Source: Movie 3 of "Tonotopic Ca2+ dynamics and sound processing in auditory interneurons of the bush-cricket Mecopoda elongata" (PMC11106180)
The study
The authors fill single identified auditory neurons (TN-1 or ON-1) in the exposed prothoracic ganglion with a calcium indicator through a microelectrode, play sounds, and compare calcium signals with spiking.

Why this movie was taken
It shows the dendritic field of one TN-1 neuron in a live preparation, filled with Oregon Green BAPTA-1 (brighter when calcium rises). Wide-field imaging at 20 or 50 Hz. Pure-tone pulses (20 ms, 70 dB SPL) of 10, 20, 30 and 40 kHz were presented; a circle over the coloured labels at the bottom appears to mark the current tone. Panels: left, raw fluorescence (grey); middle, merge; right, relative fluorescence change (DF/F) in false colour, colour bar at upper right. The clock is in seconds, negative before the pulse; it probably restarts for each tone. Frames are probably averages of several presentations. White scale bar probably 100 µm; anterior is probably up (neither stated for the movie).

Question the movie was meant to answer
Does calcium in the TN-1 dendrites change after each tone, and if so when and where?

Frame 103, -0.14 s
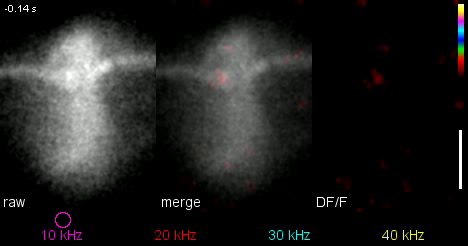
TN-1 is a first-stage auditory interneuron: receptor cells of the foreleg ear send their axons into the prothoracic ganglion and excite its dendrites, and TN-1 passes the message on as spikes. In bush-crickets generally, these afferents end in tonotopic order, so different tones can reach different parts of a dendritic field. Synaptic depolarisation, and perhaps spikes spreading back into the dendrites, should open voltage-gated calcium channels; calcium-permeable transmitter receptors may also contribute. The calcium is then pumped out or sequestered, much more slowly than the spikes themselves end. Pulses at four frequencies will test when and where this happens.

The arbor fills a dense anterior lobe and a larger, more diffuse posterior one, with a thin neurite leaving on each side where they meet; one probably leads to the soma and the other to the axon, but this view does not settle which. Raw brightness here reflects dye and the thickness of the arbor as much as calcium, and wide-field blur hides individual branches.

At 0.14 s before the 10 kHz pulse, the dendrites are at rest: DF/F is almost empty, with scattered patches at the bottom of the scale. Some lie beyond the arbor, so most are probably noise; the strongest, near the neurite junction, could be a small spontaneous fluctuation, which one frame cannot establish.

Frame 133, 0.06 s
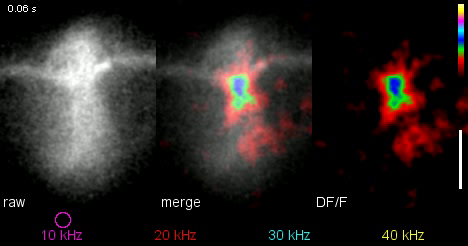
The 10 kHz tone has driven calcium into part of TN-1's dendritic field. DF/F is still at noise level at -0.04 s. It begins to rise just posterior to the neurite junction while the 10 kHz marker is filled (-0.02 and 0.00 s), peaks there at about 0.04 s, slightly above mid-scale, and is just past its peak at 0.06 s. The rise therefore starts with the marker, and calcium and the dye outlast the sound.

The likely cause is afferent excitation opening calcium channels in the dendrites. The response is uneven: a weaker patch lies in the posterior lobe, on the side where the base of one neurite also rises, while most of the anterior lobe and the opposite posterior flank stay near baseline, although they hold dye. This favours local synaptic input, perhaps where 10 kHz afferents end, over a uniform spread of spikes through the arbor. Spikes could still add calcium near the junction, and only the other tones can test frequency mapping.

The earlier patch beside the junction had vanished before the pulse, so it was a brief fluctuation or noise.

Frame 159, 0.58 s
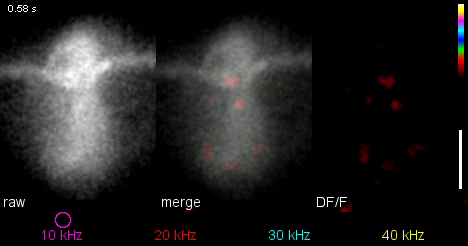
TN-1 clears the calcium left by the 10 kHz tone, and its dendrites are almost back to rest by 0.58 s. The focus just posterior to the neurite junction drops from mid-scale to the low end by about 0.24 s, then lingers weakly near the junction until about 0.5 s. Only specks like those before the pulse remain. The dye-filled arbor stays bright, so this is not loss of dye. Membrane pumps, exchangers and internal stores probably remove the calcium; the indicator itself binds calcium and may prolong the tail.

At 0.14 s, as the focus was already fading, faint signal reached more of the anterior lobe and both sides of the posterior lobe. Calcium diffuses only several micrometres in that time, so it did not travel there from the focus. Weak, wider entry, from synapses or back-spreading spikes, hovering near the noise is likelier. The earlier note's quiet posterior flank was therefore perhaps only weakly activated, though the strong response stayed local.

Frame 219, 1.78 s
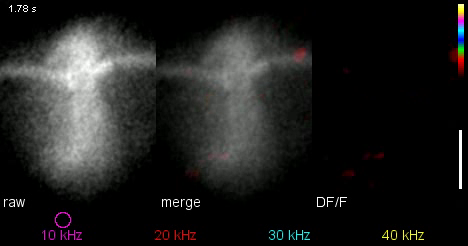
TN-1's dendrites stay at rest: the 10 kHz tone produced one brief calcium rise, with no clear second wave during the next 1.2 s. Between 0.78 and 1.78 s, DF/F never leaves the bottom of its scale. Faint patches become more numerous around 0.98 to 1.18 s along the neurite junction and posterior margin, then largely vanish by 1.38 s. They change place between views and some lie at or beyond the arbor's edge, where little dye makes DF/F noisy and slight ganglion movement could mimic a signal. Weak spontaneous synaptic input is possible but not shown, and the lone spot on one neurite at 1.78 s is no firmer.

Since patches this strong recur near the junction without a new tone, the weak tail I described until about 0.5 s may have been partly noise. Calcium entry has evidently ended and clearance has kept pace with any resting leak, leaving a low baseline before the next tone.

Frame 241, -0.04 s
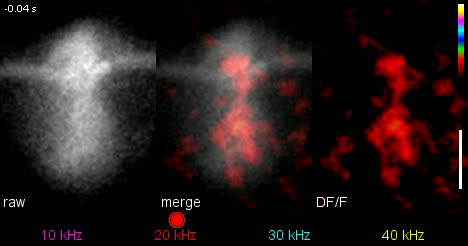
TN-1's dendrites now begin to respond to the 20 kHz tone, with calcium rising along much of the arbor's long axis. After staying at rest to about 2.08 s and restarting at noise level at -0.12 s, DF/F rises by -0.04 s in a near-continuous band from the base of the anterior lobe through the posterior lobe. It is strongest in the centre of the posterior lobe, well behind the 10 kHz focus, though still low on the scale.

A neuron cannot anticipate a tone, and the 20 kHz marker has just filled, as it did when the 10 kHz response began. The rise therefore belongs with the marker, and clock zero is not a fixed pulse onset. Faint signal one frame before the marker fits the smoothing over about three frames that the noise shows.

Afferent synapses probably open calcium channels at several sites along the arbor, faster than diffusion could spread calcium from one. The backward shift fits tonotopic input, but an early frame cannot establish it. Patches on the flanks may be noise.

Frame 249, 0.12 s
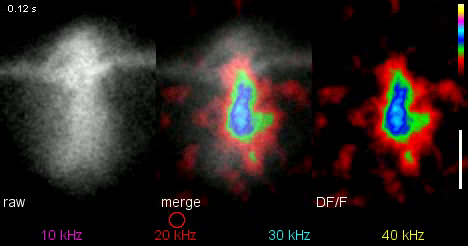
The 20 kHz tone drives calcium into TN-1's midline dendrites in two steps. Posterior midline DF/F roughly doubles between -0.04 and 0.00 s, while or just after the marker is filled, holds in the low range until 0.06 s, then climbs past mid-scale by 0.10 s and is slightly higher at 0.12 s. The active column now runs from just behind the neurite junction to the mid-posterior lobe, with a weaker extension onto one flank.

Tens of micrometres brighten within about 40 ms, too fast for diffusion, so calcium channels probably open along the whole column. The second step starts about 100 ms after the marker empties, too late for dye lag alone. Prolonged afferent input, later synaptic input or spikes entering the arbor could each supply it; this movie records no spikes.

The -0.04 s band was therefore the start of the response. The column also takes in the region just behind the junction that 10 kHz excited, so 20 kHz seems to recruit more dendrite, most of it farther back. Much of the anterior lobe stays quiet despite its dye, again favouring local input.

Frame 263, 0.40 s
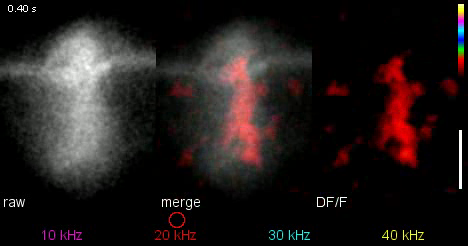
TN-1 is now clearing the 20 kHz calcium load, and its dendrites are well on the way back to rest. DF/F falls from past mid-scale at 0.12 s to the low end by 0.36 s, leaving a thin midline column at 0.40 s. The signal narrows in place rather than spreading, so pumps, exchangers and buffering, more than diffusion along the arbor, probably end it.

The flank extension weakens from about 0.16 s, while the mid-posterior core holds near mid-scale until about 0.30 s. The core started higher, so it may simply take longer to decay; thick midline neurites, with little membrane per volume, could also clear slowly. The small spot at the neurite junction flickers and shows no reliable second rise.

The tail outlasts the 10 kHz one, as a larger load would predict, although longer input would also lengthen it. It retraces much of the band at -0.04 s, as expected if that band was the start of the same response.

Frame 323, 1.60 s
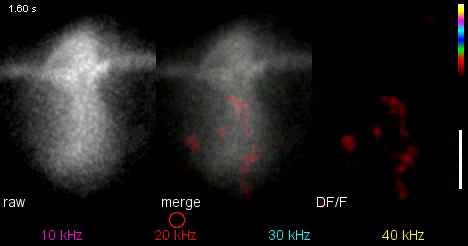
TN-1 finishes clearing the 20 kHz calcium load and returns close to rest, after one small rebound. At about 0.44 s the mid-posterior core brightens again for some 100 ms, to roughly two thirds of its peak level, while the rest of the column keeps fading. A little late calcium entry could do this, but so could flicker, and it is too small to count as a second response. The midline column breaks up by 0.60 s, when the front part near the neurite junction has mostly faded and a weak remnant holds the middle of the posterior lobe. That remnant shrinks by 0.80 s and is only faint at 1.00 s. Most calcium therefore leaves within about half a second of the peak. The slower tail probably reflects pumps working at low calcium while buffers, including the indicator, release their bound ions.

From 1.20 s the midline nearly empties, yet low patches reappear there between about 1.40 and 1.60 s in changing positions. Flicker, slight movement or weak spontaneous input could each produce them, and none can be singled out. They stay far weaker than the signal at -0.04 s, so they do not undermine that band as an early response.

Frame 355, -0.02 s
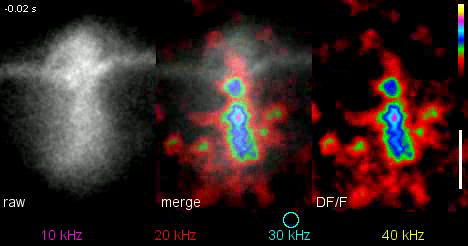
TN-1's dendrites fill with calcium again in the 30 kHz trial, about as strongly as at 20 kHz overall and with the brightest single spot so far. They stay at rest to 2.02 s and hold only scattered noise at -0.12 s. DF/F begins to rise with the filled 30 kHz marker (-0.06 and -0.04 s), and by -0.02 s the midline column stands well past mid-scale, its peak in the front half of the posterior lobe. A rise this large within about 60 ms along the whole column needs channels opening at many sites, probably driven by dense afferent input, with spikes perhaps adding to it.

The column overlaps the 20 kHz one, includes a separate focus just behind the neurite junction, near the 10 kHz site, and reaches farther back, where calcium is about twice as strong as at 20 kHz. Weaker signal reaches both posterior flanks and the base of the anterior lobe. Higher tones so far extend a shared region backward.

The marker leads this rise, as it did for 10 kHz and nearly so for 20 kHz, although it now fills earlier on the clock. The response therefore looks tone-driven, and clock zero does not mark pulse onset here.

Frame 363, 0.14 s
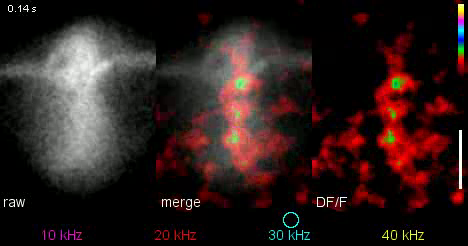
TN-1 holds its 30 kHz calcium load for roughly 100 ms and then begins to lose it; by 0.14 s the midline DF/F is down to about half its peak or less. The column stays near its peak until 0.00 s, then by 0.04 s breaks into separate sites just behind the neurite junction, in the front posterior lobe and farther back. The posterior sites partly rejoin at 0.08 s, but this break and rebound are mostly flicker, because raw brightness of the same dendrites stays near its maximum until about 0.10 s. Low signal remains along the midline and on the flanks at 0.14 s.

Calcium entry has probably slowed or stopped, leaving buffers, pumps and exchangers to lower the signal. Some DF/F drops within 20 to 40 ms look too abrupt for dye and clearance alone, so noise probably exaggerated them.

The larger-load explanation I gave for the long 20 kHz tail is weakened: a similar load here fades sooner, so 20 kHz input may have lasted longer.

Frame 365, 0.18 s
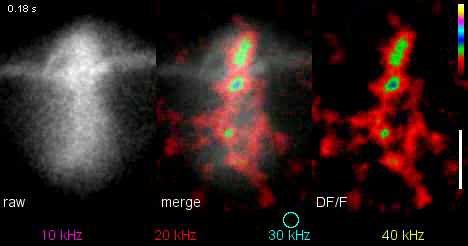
TN-1's front dendrites now brighten while those behind keep fading. Within 40 ms the focus just behind the neurite junction strengthens slightly and holds in the upper low range, near mid-scale at its centre, while the anterior-lobe midline goes from faint signal to a continuous low-range column. Each anterior step is upward, unlike the earlier flicker. The front posterior site fades and the rear one shrinks slightly, so the rise is local.

Diffusion could not carry calcium that far so fast; channels probably open within the anterior dendrites themselves. This comes about 0.24 s after the marker filled, late for direct afferent input, so delayed synaptic input, spikes invading this region or a spontaneous event are likelier. In other bush-crickets, higher-frequency afferents tend to end farther back, so simple tonotopy would not predict this site. The arbor shifts by well under a micrometre, so sideways movement alone is unlikely to cause it, but raw brightness rises only slightly and noise or focus change remain rivals.

The midline rise at the marker remains the clear 30 kHz response; this late anterior event is a weaker addition to it.

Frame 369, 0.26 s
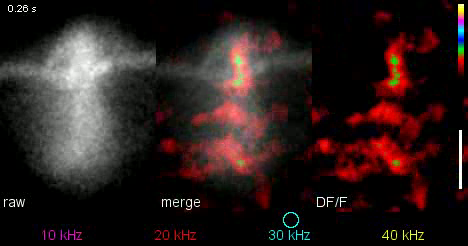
TN-1's anterior calcium rise does not last, and its dendrites settle back toward a low, patchy signal. The anterior-lobe midline peaks near mid-scale at 0.20 s, then shrinks to a small low-range core by 0.24 s. The focus behind the neurite junction is already falling at 0.20 s and reaches the bottom range at 0.22 s. Both sites were active beforehand, so this is unequal fading rather than calcium travelling forward. The slight return near the junction at 0.26 s is within flicker.

Buffers and pumps probably remove whatever calcium entered. Yet the junction focus loses its signal within about 40 ms, much faster than the 10 and 20 kHz tails, and an indicator that binds calcium this tightly should respond more slowly. Raw brightness at the junction falls much less over the same frames, so noise probably deepened this dip. The anterior rise was similarly brief, so its cause stays open. Low signal persists in the midline and flanks of the posterior lobe; weak remaining calcium could explain it, but its shifting outline does not show new entry.

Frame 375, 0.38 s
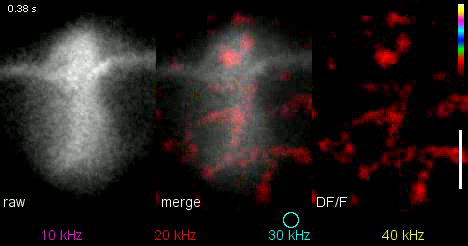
TN-1's remaining calcium signal now drains from most of its midline, leaving only bottom-range patches by 0.38 s. The site just behind the neurite junction stays in the low range until 0.32 s, weakens over the next 40 ms and is almost gone by 0.38 s. The front posterior site strengthens only marginally near 0.30 s before thinning, while the rear site breaks into shifting strands. Separate sites fade in place over about 100 ms without a travelling front, so buffering and pumping within each dendrite probably dominate over calcium moving along the arbor.

I called the return near the junction at 0.26 s flicker, but it persists for several frames, so the dip at 0.22 s was probably the artefact and some calcium may have lingered there throughout.

A patch remains in the anterior lobe, but it is no stronger than the scattered flank signal. The junction also looks slightly sharper in the raw view, so small movement or focus change may have exaggerated the final drop.

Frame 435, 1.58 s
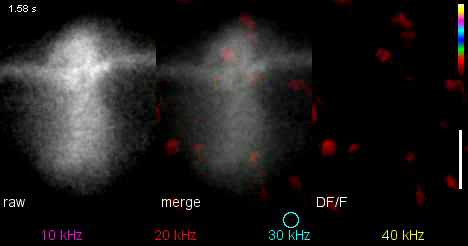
TN-1 completes its recovery in the 30 kHz trial, and its midline dendrites return to rest with no second calcium rise. The posterior column is already reduced to an isolated spot by 0.58 s; this weakens, returns faintly around 0.80 s and is gone by 0.98 s, so any residual calcium there has been pumped out or sequestered. The arbor keeps its dye throughout.

Weak patches still come and go in the anterior lobe. One fades by 0.98 s, then others appear at 1.18 and 1.38 s in slightly different places before nearly vanishing at 1.58 s. This lobe is rich in dye, so low-dye noise explains them poorly; slight tissue movement or weak spontaneous input is likelier. The patch on one posterior flank recurs near the arbor's margin, where movement or a baseline offset could sustain it.

Because anterior signal recurs without a tone, the late anterior rise at 0.18 to 0.20 s, although stronger, may be spontaneous. The midline response that began with the marker is unaffected: nothing of its size recurs here.

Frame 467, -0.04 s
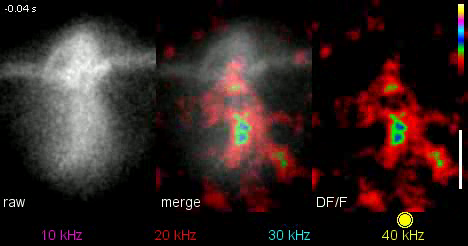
TN-1's dendrites go from rest into a broad calcium rise as the 40 kHz tone is marked. Only isolated patches remain at -0.14 s. The marker fills at -0.06 s, when faint signal first appears, and by -0.04 s low signal covers the midline from the neurite junction through much of the posterior lobe, with a mid-scale core in that lobe and weaker foci just behind the junction and on one posterior flank. Such distant sites rising within about 40 ms suggests channels opening locally, probably under afferent input, though spikes could add to it. The sites overlap those of 20 and 30 kHz, which favours shared dendrites over a separate 40 kHz territory, but the strongest rise is in the mid-posterior lobe and the focus near the 10 kHz site is weak.

In all four trials calcium has now climbed from rest along with the filled marker, within one frame of it, while quiet periods show no midline signal of this size. A tone-linked origin is therefore well supported, and clock zero is simply not aligned with the tone. The arbor barely moves, so movement does not explain the core, although the flank focus near the margin is less secure.

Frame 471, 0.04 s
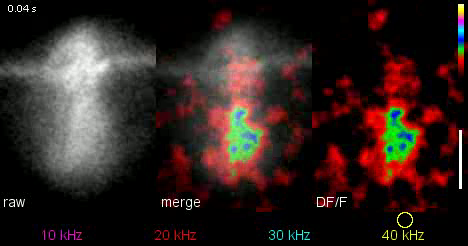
TN-1's calcium rise peaks almost at once in the mid-posterior lobe, then persists there while other sites weaken. The core climbs from mid-scale to its highest level at -0.02 s, just as the 40 kHz marker empties, then falls back to around mid-scale by 0.02 s and holds at 0.04 s. The focus behind the neurite junction and the one on the posterior flank both fade to low signal, so entry there was probably weaker or briefer.

As its peak drops, the core widens backward and to one side by tens of micrometres within about 40 ms. Diffusion is too slow for that; neighbouring branches probably opened their own calcium channels, under afferent input or spikes, although flicker could also blur the outline.

The lasting signal sits well behind the 10 kHz site: at 40 kHz the dendrites just behind the junction reach less than half their 10 kHz level, while the mid-posterior dendrites far exceed theirs. This reversal fits tonotopic input from afferents that end farther back.

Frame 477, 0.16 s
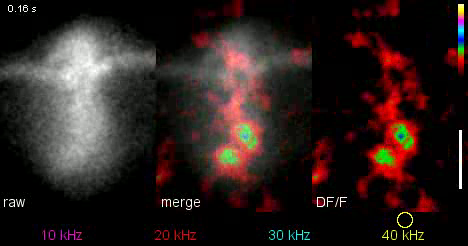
TN-1's mid-posterior dendrites hold their calcium for about another 60 ms, then begin to clear it. The core climbs from around mid-scale at 0.04 s to slightly past it at 0.08 s and stays high at 0.10 s. Calcium channels probably remained open or reopened there under prolonged afferent input or spiking. Counted from the marker, this second hump comes at nearly the same delay as the second step at 20 kHz, which favours a real later phase of the response over flicker.

Clearance is uneven. The front of the core drops to low range by 0.12 s and the rear site weakens by 0.14 s, leaving two separate foci at 0.16 s. They shrink in place, so pumps and buffers probably act locally while the last sites to fade had more calcium or cleared it more slowly. Weak midline signal toward the anterior lobe shows no firm new entry.

The sideways widening I attributed to neighbouring branches vanished by 0.06 s, so it was probably flicker or focus change.

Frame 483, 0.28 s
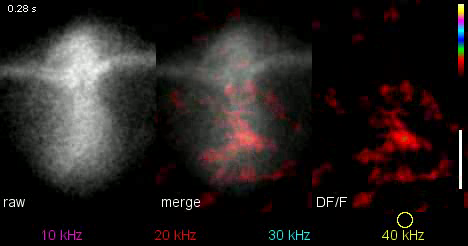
TN-1 now clears most of the 40 kHz calcium load, and its posterior dendrites fall from mid-scale to the bottom of the range by 0.28 s. The rear of the two remaining foci drops to low signal by 0.20 s. The front one, slightly stronger at 0.16 s, keeps small brighter points until about 0.22 s and is the last firm site. That order fits the idea that the most heavily loaded dendrites take longest to recover, as pumps, exchangers and buffers act locally. Neither focus sends a front along the arbor.

The midline at the neurite junction fades by about 0.26 s. Just behind it, a patch strengthens marginally from 0.20 to 0.24 s and then breaks up; late synaptic input could do this, but so could slight movement, and it stays too weak to count as renewed entry. The thin flank and rear-margin strands at 0.28 s look no firmer than earlier noise.

The decay runs somewhat faster than after 20 kHz, so calcium entry probably ended by about 0.10 s, with no sign of prolonged input since.

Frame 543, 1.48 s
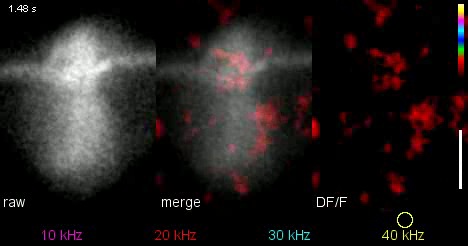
TN-1 completes its recovery from the 40 kHz trial, and its dendrites show no convincing second calcium rise. The mid-posterior focus, still slightly above its surroundings at 0.28 s, has lost its connected form by 0.48 s, so pumps, exchangers and buffers have probably removed most of the load by then. My last note put that focus at the bottom of the range too early: it was still the firmest site at 0.28 s.

At about 0.62 s a mid-posterior patch briefly regains the level it had at 0.28 s, near the site of the response, and is gone within about 100 ms. Weak spontaneous input is possible, but raw brightness hardly changes, so noise is likelier. Low signal also lingers beside the posterior midline until about 0.88 s and could be a slow calcium tail. However, it shifts sideways and has gone by 1.08 s, when the arbor is almost empty. A marginally stronger spot on that flank at 0.88 s does not last. The junction and flank patches at 1.48 s appear from near baseline without a new tone. Weak spontaneous input could produce them, but noise or slight movement is likelier, since similar patches occur beyond the arbor.

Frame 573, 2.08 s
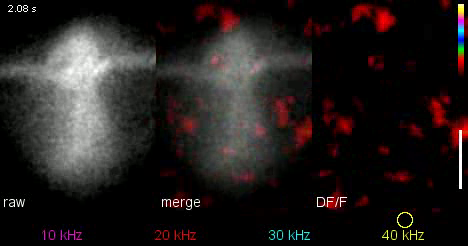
TN-1's dendrites stay at rest to the end of the 40 kHz trial, with no sustained calcium rise. The junction patch from 1.48 s is gone 100 ms later, and low-range patches then change place at every view. They become more numerous at 1.88 s, and at 1.98 s a strand runs from the junction toward one posterior flank like an active branch, but it has vanished by 2.08 s. After the tones, firm calcium signals mostly faded in place over a few hundred milliseconds, so such brief patches are probably noise or slight movement. Small spontaneous inputs cannot be excluded. By 2.08 s the strongest patches lie at or beyond the arbor's margins, where there is little dye.

Across the trials, calcium rises along with every filled marker, mainly along the midline, and the most active region lies progressively farther back from 10 to 40 kHz, by roughly 75 µm in all if the scale bar is 100 µm. The 20 and 30 kHz responses overlap widely, so input is partly shared, but the order fits tonotopic afferent input to TN-1. Smoothing over about three frames and the shifting clock leave latency unsettled to within a few tens of milliseconds.

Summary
TN-1 collects input from ear afferents on its dendrites, which overlap the region where those afferents end (PMC13198461), and sends it on as spikes. That input probably opens calcium channels in the dendrites, and pumps, exchangers and buffers then lower calcium over hundreds of milliseconds. In each trial calcium climbs along with the filled tone marker, within one frame of it. In the 10 kHz trial, calcium peaked slightly above mid-scale just behind the neurite junction at about 0.04 s and was low by about 0.24 s. In the 20 kHz trial, midline signal rose from -0.04 s to a low plateau by 0.00 s, then stepped past mid-scale at 0.10 to 0.12 s along a column into the mid-posterior lobe, and fell to the low end by 0.36 s. In the 30 kHz trial, the column peaked at -0.02 to 0.00 s, past mid-scale, and had lost about half its signal by 0.14 s; the anterior lobe rose briefly at 0.18 to 0.20 s. In the 40 kHz trial, the mid-posterior core peaked at -0.02 s, stayed high to 0.10 s and lost most of its signal by 0.28 s. Signals mostly faded in place, and no trial gave a convincing later midline response.

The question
Yes: dendritic calcium rises with every tone marker, mainly along the midline, and far exceeds anything in the quiet periods. It is strongest just behind the junction at 10 kHz, farther back along a long column at 20 and 30 kHz, and in the mid-posterior lobe at 40 kHz. The marker is filled for two frames in each trial, at -0.02 and 0.00 s (10 kHz), -0.04 and -0.02 s (20 kHz), and -0.06 and -0.04 s (30 and 40 kHz), so clock zero is not pulse onset and the rises before zero are not responses before the sound. Measured movement is far too small to explain the midline rises. The late anterior rise at 30 kHz is weakest and could be spontaneous or noise. Smoothing over about three frames hides exact latency, and individual branches cannot be resolved.

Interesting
First, much of the anterior lobe stays quiet at 0.12 s (20 kHz) although it holds dye. Its dendrites may receive little of this input or have fewer calcium channels. I am moderately sure of the pattern, less of the cause. Two-photon imaging during sound and during injected current that evokes spikes would separate synaptic from spike-driven entry.

Second, the centre of the active region moves back with each step in frequency, by roughly 75 µm from 10 to 40 kHz if the scale bar is 100 µm. The dendrites just behind the junction respond about twice as strongly at 10 as at 40 kHz, and the mid-posterior ones about four times as strongly at 40 as at 10 kHz. This fits tonotopic afferent input, known in the bush-cricket auditory neuropil (PMC6182671), with broad overlap at 20 and 30 kHz. Confidence is good for this cell and moderate in general, since one cell and one sound level are shown. More frequencies in random order, near threshold and in several cells, would test it.

Third, the 20 kHz signal takes about twice as long as the 30 kHz one to fall to half (about 0.40 against 0.20 s after the marker fills), although the two columns are similarly strong, so peak size alone does not set duration. The second step at 20 kHz suggests longer or later input or spiking; different clearance could also contribute. Confidence is low. Simultaneous recording of spikes would help.

